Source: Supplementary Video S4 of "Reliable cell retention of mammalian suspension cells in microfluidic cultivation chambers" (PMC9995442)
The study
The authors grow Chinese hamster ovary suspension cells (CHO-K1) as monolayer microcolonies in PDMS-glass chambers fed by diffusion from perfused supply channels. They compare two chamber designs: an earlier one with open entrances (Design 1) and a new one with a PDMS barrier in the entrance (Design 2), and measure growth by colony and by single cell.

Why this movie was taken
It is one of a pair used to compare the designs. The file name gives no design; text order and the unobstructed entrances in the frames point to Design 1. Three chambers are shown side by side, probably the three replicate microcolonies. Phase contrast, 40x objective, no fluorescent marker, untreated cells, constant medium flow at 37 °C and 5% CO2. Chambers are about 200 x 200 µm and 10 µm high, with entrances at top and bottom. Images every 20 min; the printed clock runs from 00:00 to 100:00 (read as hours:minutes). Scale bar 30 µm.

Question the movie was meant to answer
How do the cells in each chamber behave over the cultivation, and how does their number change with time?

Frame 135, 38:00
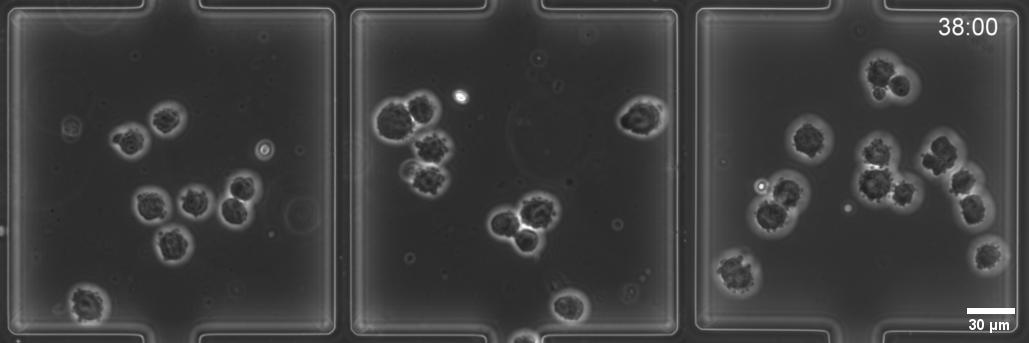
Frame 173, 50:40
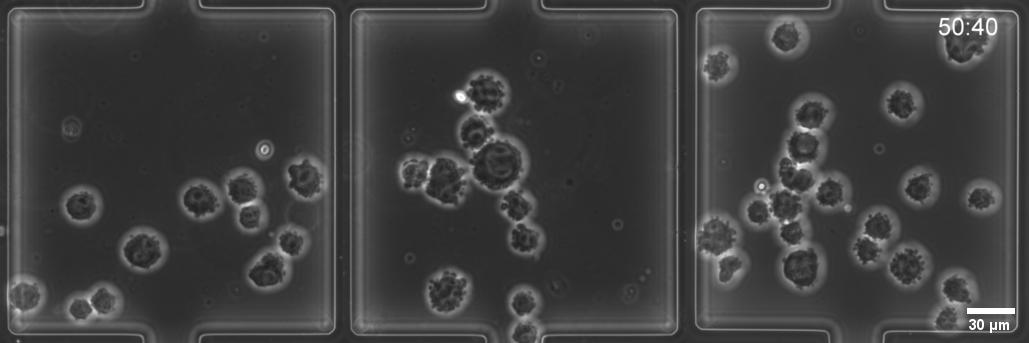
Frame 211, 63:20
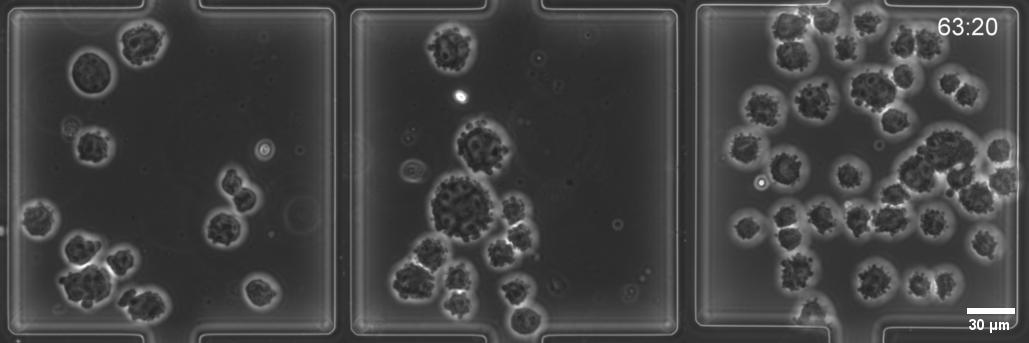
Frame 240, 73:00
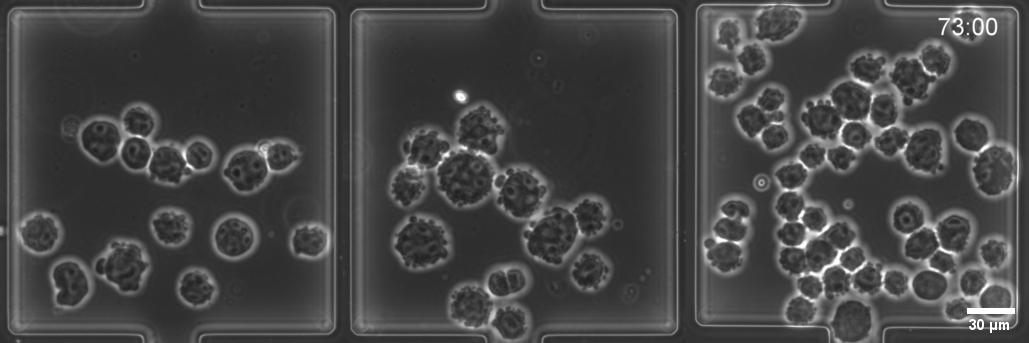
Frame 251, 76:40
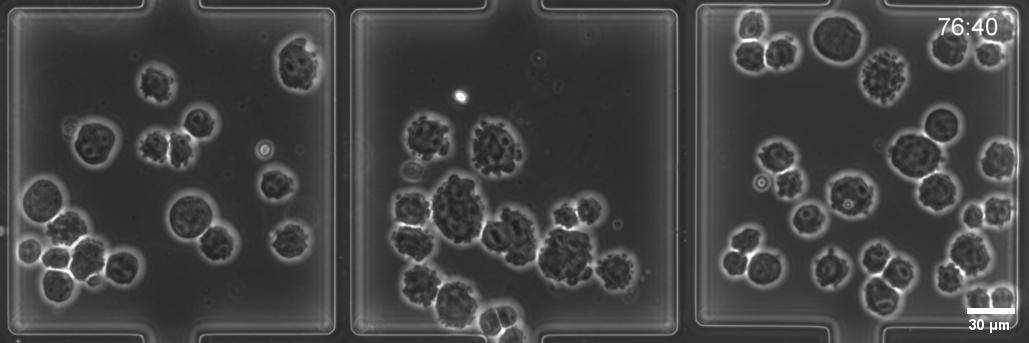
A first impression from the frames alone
A cell cleaves into about five unequal bodies, which shrink in number to one cell within four hours. Seen: one smooth cell at 51:20-52:20, a clover of small unequal bodies by 52:40 (still four or so at 54:00), two bodies by 54:40 and one cell of about 15 µm by 56:20. No obvious debris field is left. Established: multipolar spindles can cleave a cell into several parts, and incomplete bridges can let parts re-fuse. Inference: most fragments probably recombined, so cytokinesis was nearly complete yet reversible. The final cell looks smaller than the mother, so some material may have been lost or one fragment may have left.

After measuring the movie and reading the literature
Five-part cell division whose pieces mostly vanish
In one case, a hamster ovary cell split into five unequal pieces at once; over the next four hours four pieces disappeared from view while the largest stayed the same size and then slowly grew, so the pieces were more likely lost than fused back together.

This is one event in one cell. What could not be tested: no true fusion was found to calibrate the area measurement, height and chromatin are invisible, and no piece was seen leaving or lysing.

What is seen is clear. A lone, smooth, rounded cell about 22 µm wide sits in the lower right of the left chamber at 51:20-52:20; in the next frame it is five unequal bodies with bright seams, of 128, 75, 58, 35 and 32 µm². All five are present in six of six frames to 54:20 and together keep 85-98% of the mother's area. Two are left at 54:40 and one at 56:20. Neighbour count is unchanged and there is no splice.

The proposed meaning, that most pieces fused back, is not supported. When three bodies vanish, the largest goes from 147 to 152 µm² and the other from 59 to 63, while the total falls by 149, close to the missing trio's 158. When the last small body goes, the largest changes from 159 to 160. A sphere that had absorbed the trio would measure about 206 µm². Four ordinary divisions in this chamber keep 71-89% of the mother's area; this event ends at 42%. The survivor then grows from 160 to 216 µm² in 7.3 h, so it looks viable.

Loss is therefore the likelier reading, about 80%. The chamber is open and the paper says cells leave it often. The trio was about 55 µm from the lower entrance; in frames 205-207 one small cell in this chamber shifts about 50 µm in 20 min and is then absent. Yet the median shift was only 7.5 µm, so exit needs an unusual move. Breakup is the alternative: fragments look ragged beforehand, but no debris is seen. Ordinary divisions also lose up to 29% of area, so area is an imperfect stand-in for volume, and fusion with shrinkage stays possible.

A multipolar spindle would be a natural cause but is untested.

The paper does not report the event; it plots cell counts and doubling times. One-to-five divisions, and re-fusion after multi-daughter division, were described in HeLa cells under a PDMS roof (PMC3382600). What is left is a single CHO-K1 example. No five-way split was found at the 11 sites inspected in the barrier design, S5, a weak search. The event is real but of a known kind, and its most interesting claim, reversal, is not supported.

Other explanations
1. Re-fusion into the largest body (first reader), about 15%. For: bodies touch until they vanish, no debris, and re-fusion after multi-daughter division is reported in confined HeLa cells (PMC3382600). Against: no growth of the survivor at either step, so it would need matching volume loss or an unseen gain in height. 2. Engulfment by the survivor: same objection, under 5%. 3. Death process with one surviving body: fragments look ragged in frames 183-186, but they are smooth and rounded at 179-180 and the survivor grows for 7 h; included in the breakup share. 4. Neighbours mistaken for fragments: rejected; the mother is isolated in 175-178 and neighbours stay at ten. 5. Bodies never fully separated (deep lobes of one cell): not excluded for frames 179-184, since seams in phase contrast do not prove membrane closure; it would still not explain the area loss. 6. Splice, drift or focus artefact: rejected; frame differences are normal and the bodies persist for six frames.

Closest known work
Nearest opened paper: PMC3382600. HeLa cells under a 3-7 µm PDMS roof give three to five unequal daughters; one-to-five division seen twice in over 500 observations; some daughters re-fuse. Same: confined microfluidic culture, five-way unequal split in one step. What is left as new: one such event in an untreated suspension CHO-K1 cell in a nominal 10 µm chamber, with four of five bodies disappearing. PMC8554123 (opened at keywords): same group's CHO-K1 cultivation, cells treated as cylinders in an 8 µm chamber; no passage on multipolar division was returned. PMC6721694, PMC2289843, PMC13325660 (listings only): multipolar divisions in cancer cells.

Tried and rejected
Fusion positive control: none found in frames 104-132, middle chamber. First control outlines included failures for division A (sums 203-300 µm²) and a neighbour in C169 (517 µm²); replaced by inspected outlines. Pancake-volume model falls by a third already at the split (3092 to 2035 µm³), so it depends on assumed height and was not used; this goes against reading area as volume. Frame 173 outline failed and was discarded. Displacement statistics: one crash, then linking errors in the tail. Residue test at the trio's site inconclusive, survivor's halo in the patch. Blob detector: many false hits in S5.

